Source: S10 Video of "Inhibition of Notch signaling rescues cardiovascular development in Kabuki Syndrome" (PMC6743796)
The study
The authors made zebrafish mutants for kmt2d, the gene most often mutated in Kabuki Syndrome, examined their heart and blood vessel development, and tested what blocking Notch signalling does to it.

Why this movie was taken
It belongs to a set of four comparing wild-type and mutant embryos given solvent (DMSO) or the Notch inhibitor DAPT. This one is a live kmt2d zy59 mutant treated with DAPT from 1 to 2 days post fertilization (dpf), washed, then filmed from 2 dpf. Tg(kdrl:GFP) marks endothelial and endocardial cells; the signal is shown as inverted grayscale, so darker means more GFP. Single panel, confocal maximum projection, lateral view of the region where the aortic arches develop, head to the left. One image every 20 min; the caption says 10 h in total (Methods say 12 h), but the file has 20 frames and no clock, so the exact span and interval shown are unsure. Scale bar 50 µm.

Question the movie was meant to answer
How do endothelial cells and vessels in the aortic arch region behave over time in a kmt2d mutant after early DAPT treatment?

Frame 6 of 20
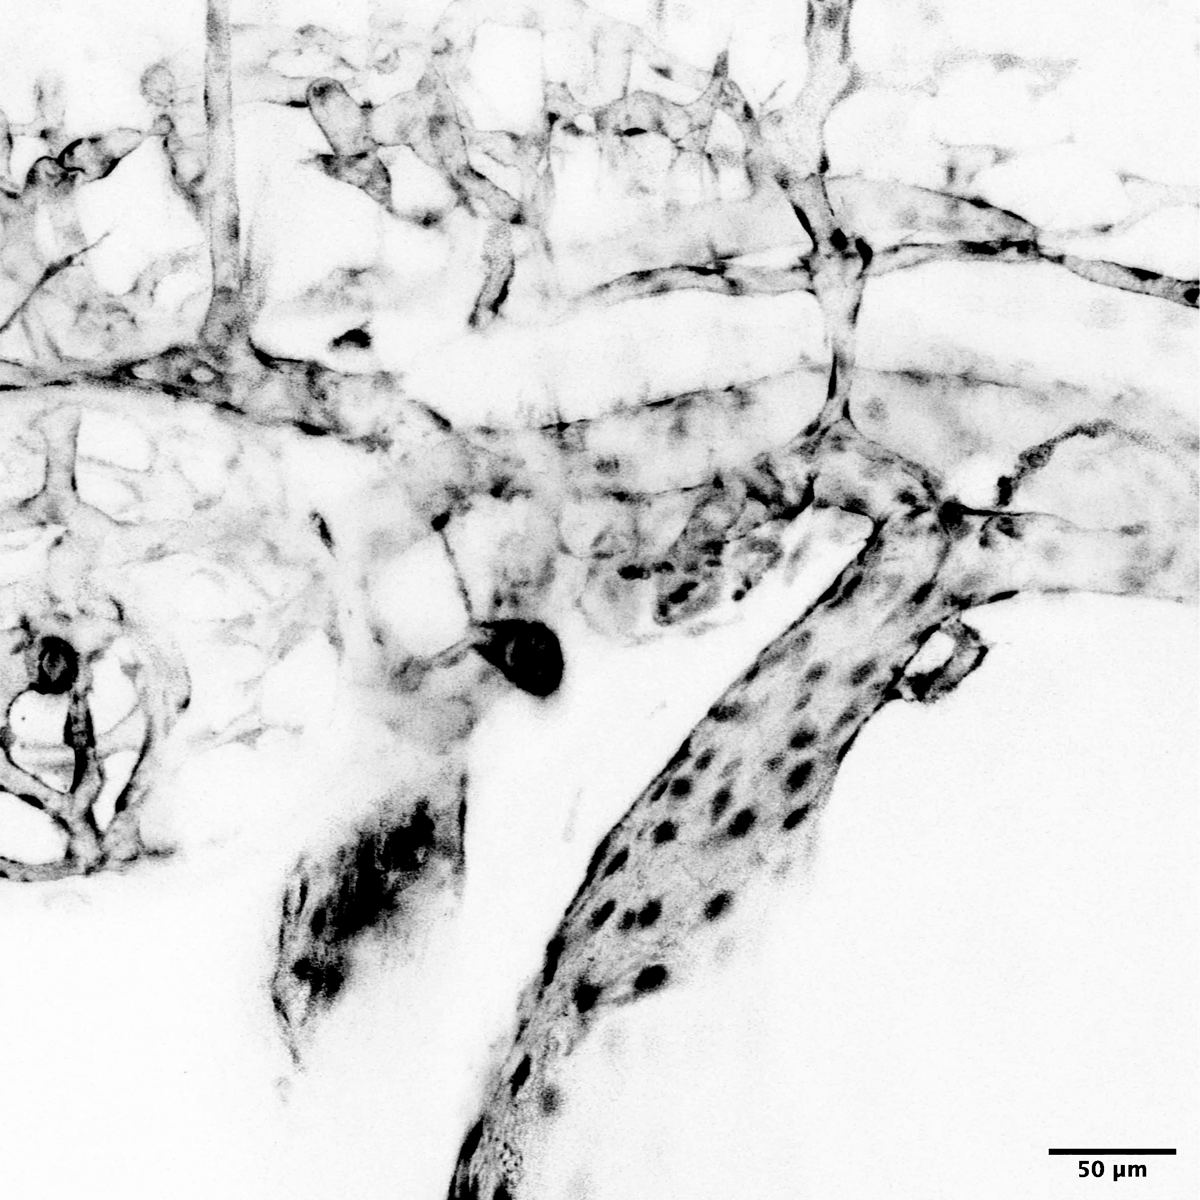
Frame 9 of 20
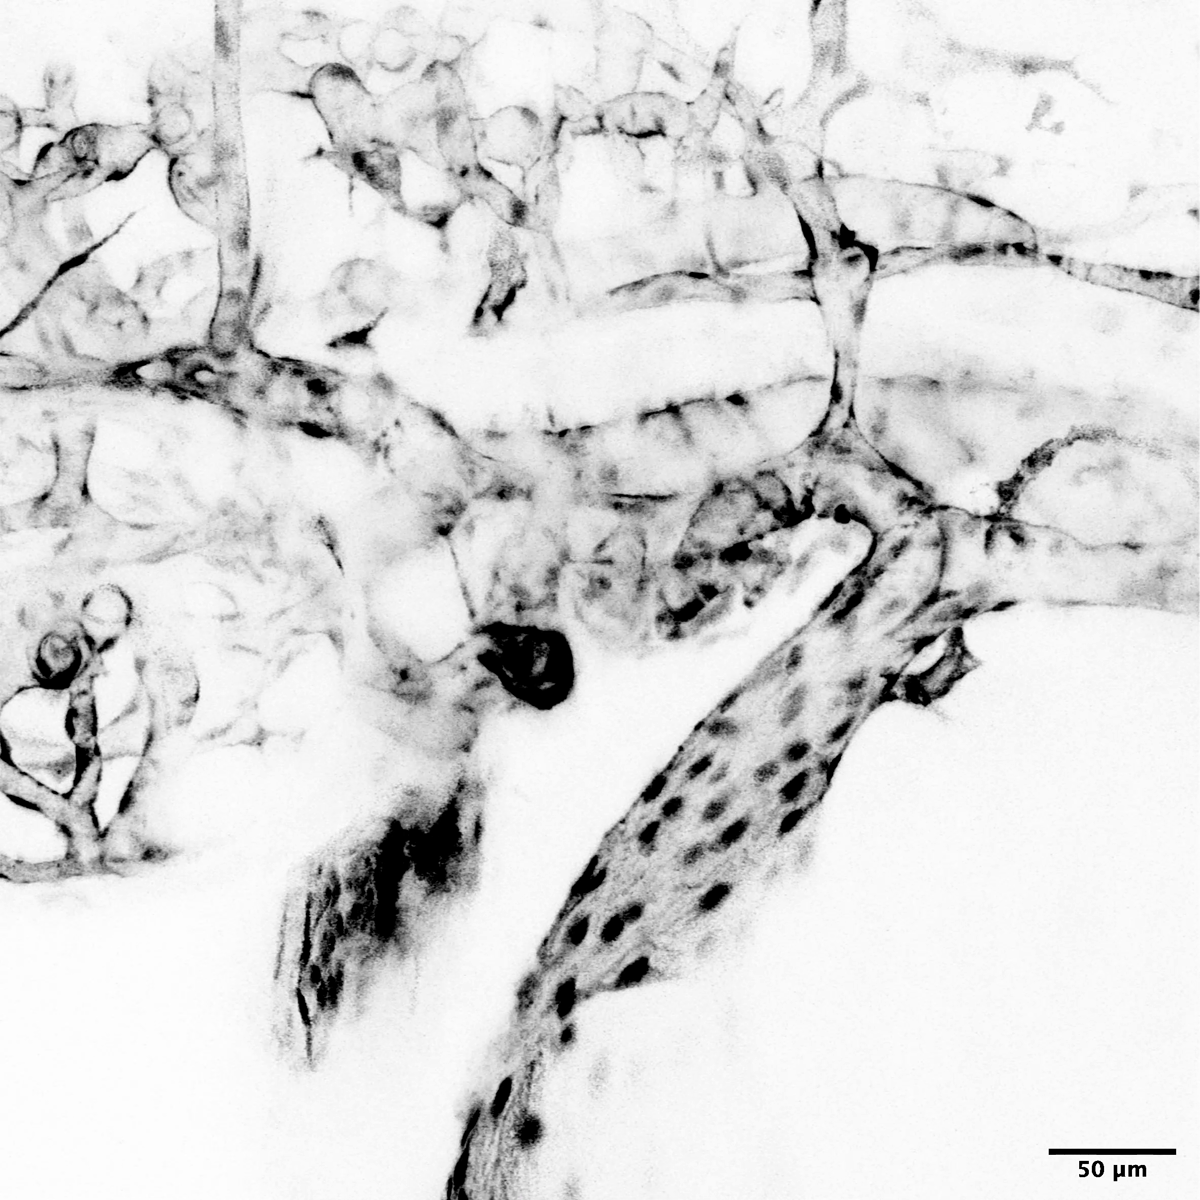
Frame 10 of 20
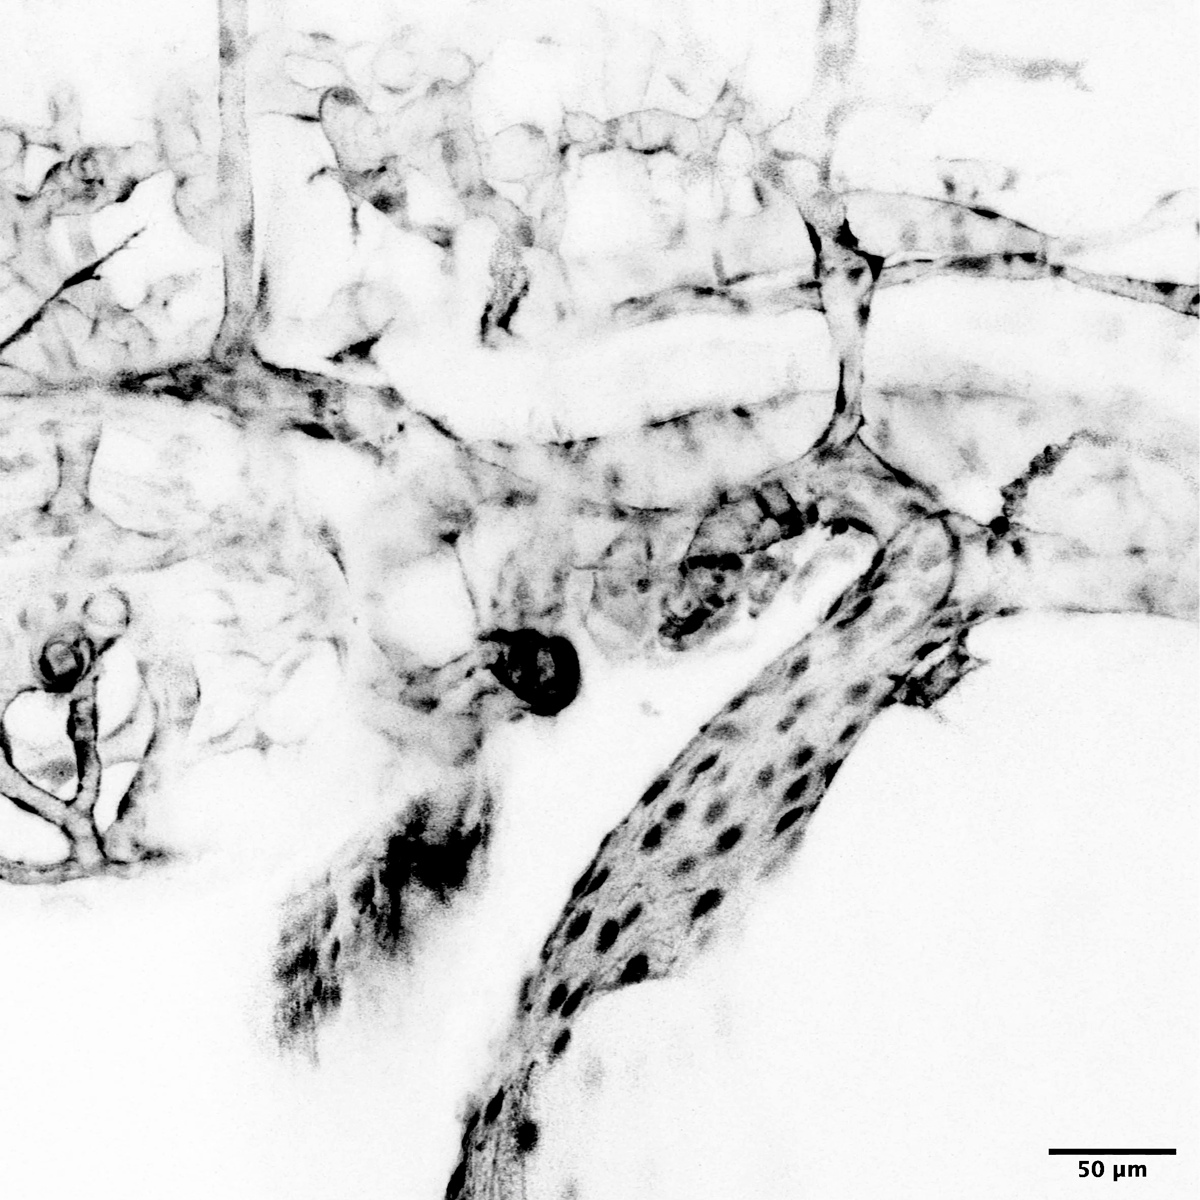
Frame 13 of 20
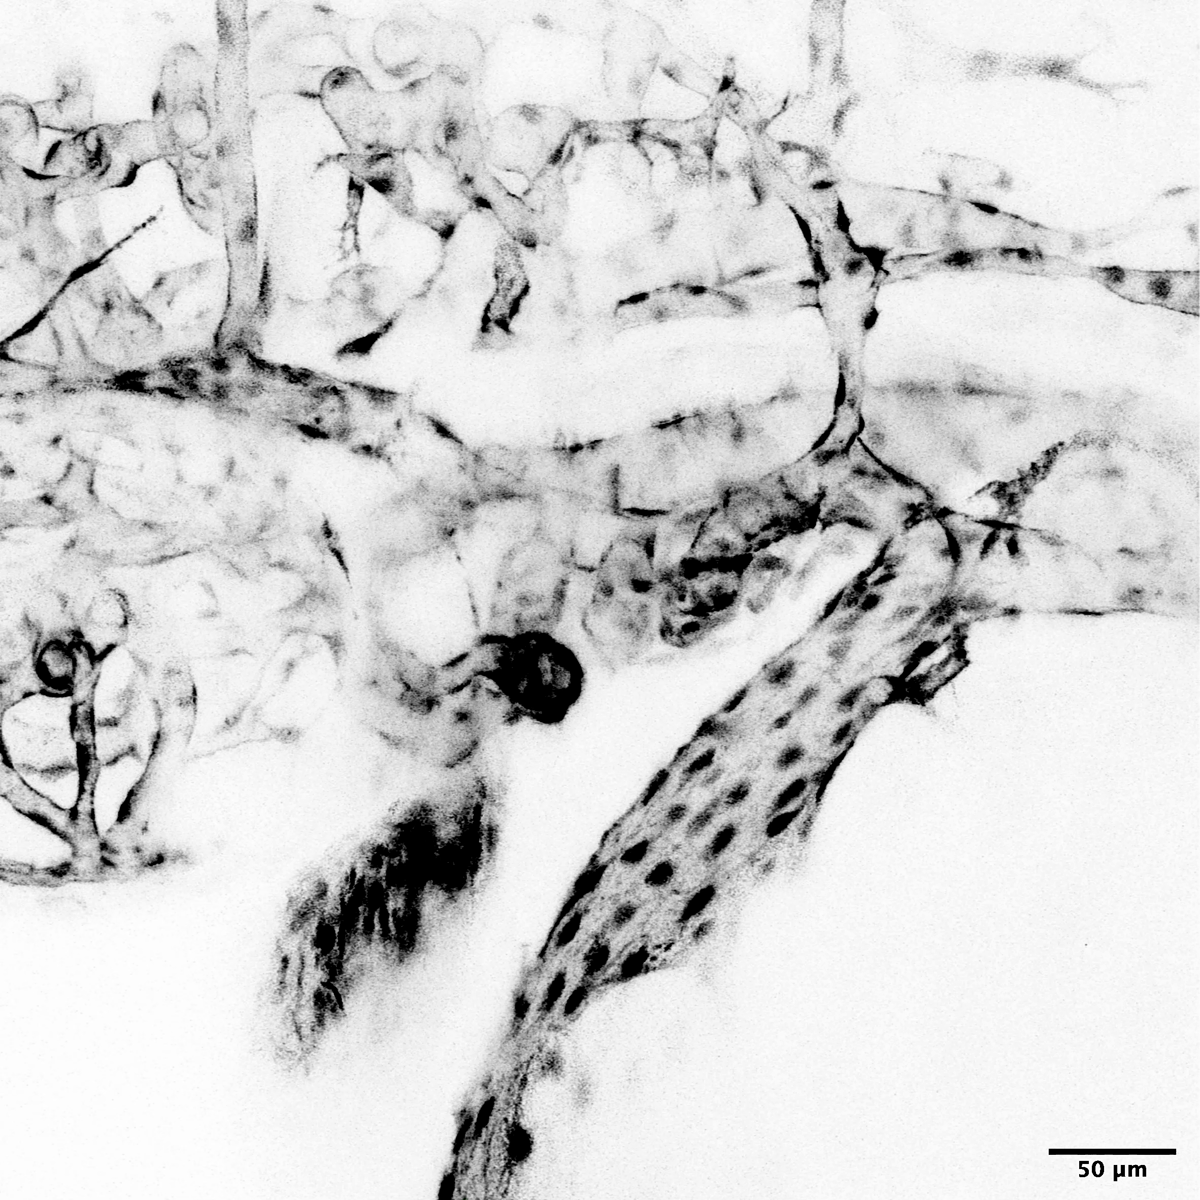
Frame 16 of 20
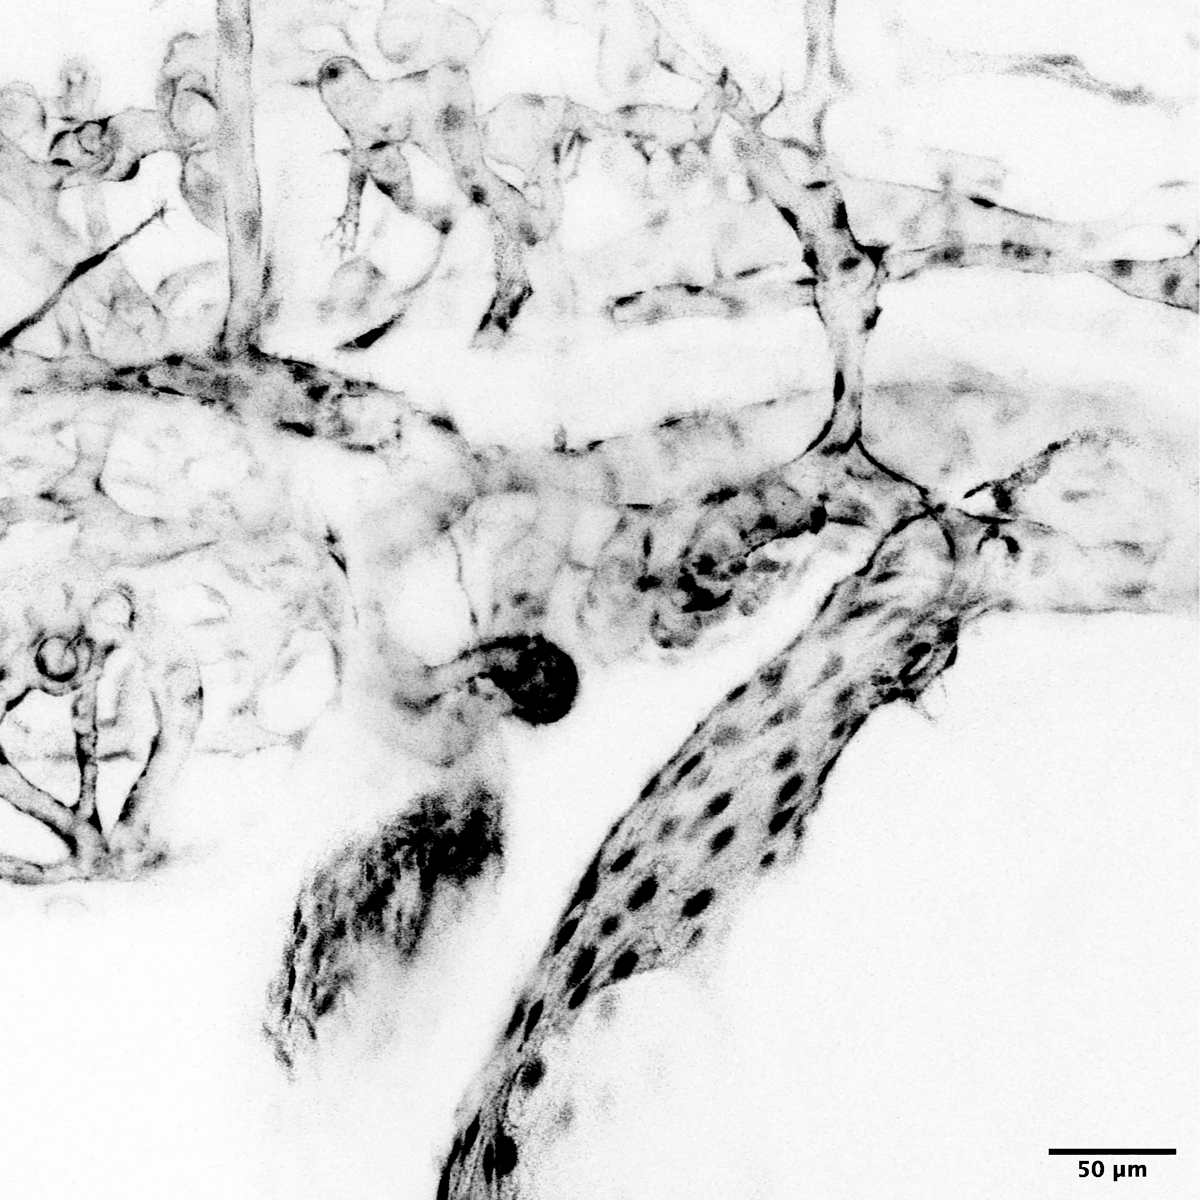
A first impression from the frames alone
The arch mass may be a bent or coiled tube whose cavity opens, shrinks and reopens, so it need not be a solid clump hollowing once. Frames show: the mass is almost uniformly GFP-rich at first. Weaker pockets appear inside a rim by about frame 9 and are clear in frames 11-13. They become smaller around frames 14-17 and return in frames 18-20 as an inner ring within the outer rim, while a two-walled neck grows clearer on the anterior side. The outer size hardly changes. Established: endothelial lumens can open and collapse before stable perfusion. Inference: a ring inside a rim, continuous with a two-walled neck, is what a short tube bending toward the viewer would look like. The cavity may be pressurised only intermittently, or the blind tube may be curling in place because it cannot elongate. Slow rotation, or dimming of a saturated signal, could give part of the same picture.

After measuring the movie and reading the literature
A stunted arch artery has a changing cavity
In one drug-treated mutant fish, a bright lump that looked solid is a short artery stub, probably bent, whose pale inner gap is visible from the start and shrinks and widens twice in 20 frames, though whether the cavity itself closes is untested.

Missing tests come first. Whether the cavity really closes needs the z-stacks, an unsaturated display or a flow tracer, and none is available. What follows is one structure in one embryo, seen in a clipped maximum projection.

The dark mass behind the first arch artery is labelled the opercular artery, ORA, in Fig 9D. Companion movies support a hollow stub. A ring within a rim appears in 3 of 3 other short ORAs: the DMSO mutant S8, where it sits at the tip of an obvious tube, the DAPT-treated wild type S9, with neck, curved partition and inner ring, and the untreated mutant S4. It is absent as a bulb in S7, whose ORA is a long loop, and in S14 at 3 dpf. In these movies the form is therefore not limited to DAPT. That the S10 stub is bent, rather than a round hollow bulb, is inferred.

The pale gap changes measurably: 61 µm² at frame 2, 4 at frame 6, 108 at frame 13, 46 at frame 16 and 117 at frame 19. That is two shrink-and-widen cycles. They are smooth (autocorrelation 0.56, p 0.0004) and not correlated with whole-frame brightness (r 0.09). The first reader was wrong that the mass starts almost uniform: pockets are present in frames 1-3, which speaks against a clump hollowing once. Outer area also varies, 756 to 1029 µm², and the teardrop becomes round.

Several measurements weaken the reopening-lumen reading. Smoothness would equally follow from slow tilt or from wall cells moving over a constant gap. The pocket splits and moves at frames 13-16. The first re-widening overlaps sample shifts of 5 to 7 pixels, though the second does not. Saturated pixels in the crop fall by the end. The cycle repeated in 0 of 2 movies measured: S8 opened and stayed open, S4 was too noisy to score. I put a real lumen change at about 0.35 and an unchanged lumen seen differently at about 0.5.

Lumens that close and reopen are known: unicellular zebrafish stalk cells do so around mitosis (PMC4610218), and junctional rings collapse before stable lumens in the DLAV (PMC11564304). Intermittent pressure, a blind end and curling from failed elongation are untested here.

The source paper reports abnormal ORA shape and reduced lumens, not this time course. By eye, Fig 9D, captioned as a last time point, resembles frame 1. Only the time course of the gap in this one ORA is left as new, and it is modest.

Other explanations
1. Unchanged lumen with tilt or wall cells passing over it (about 0.5): for, eccentricity 0.76 to 0.43, pocket splits and moves, sample shifts at f6-7 and f9-10; against, no jump accompanies f13-19. Not separable without z-stacks.
2. Lumen collapse in mitosis (one route to a true lumen change, about 0.1): for, described in zebrafish unicellular stalk cells; against, no division is resolvable here, and that paper finds multicellular tubes keep their lumen.
3. Solid cluster hollowing once (about 0.05): against, pockets in f1-3 and in Fig 9D.
4. Dimming or display alone (about 0.05): saturated pixels in the crop fall 4787 to 3597, which may enlarge the last opening; but whole-frame brightness is flat (36.7-42.5) and dimming cannot explain shrinkage at f4-6 and f14-16.
5. Single-frame noise or aliased heartbeat (<0.05): against, autocorrelation.

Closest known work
PMC6743796 (source, opened): same structure, labelled ORA and drawn curled; no pocket time course. PMC4610218 (opened) is the nearest for the dynamics: unicellular zebrafish stalk cells lose their transcellular lumen in mitosis and re-inflate it; multicellular tubes keep theirs. Same: a lumen that closes and reopens. Differs: trunk vessels, normal embryos, single-cell resolution. PMC11564304 (opened): transient junctional rings collapse before stable lumens in the DLAV. PMC7603353 seen in search only. Seven searches (26-28, 32-35) gave no paper on the ORA cavity over time. What is left as new: a descriptive time course of this gap in one mutant ORA.

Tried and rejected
Solid clump hollowing once: against it, pockets in f1-3. Global dimming as sole cause: no brightness correlation. Frame noise or heartbeat aliasing: series is smooth. DAPT-only form: ring-in-rim also in S4 and S8. Reversed playback: not favoured by S8 sprout. Failed or weak measurements: S4 interior/rim ratio jumps 0.38-0.86 without clear cycles, segmentation unstable; S8 frame 3 mis-segmented (area 3805 px against about 1,500-2,100); S8 interior falls from 133 to about 66-94 and stays there, so no reopening. S3 movie was not opened; the attempt to view it failed.

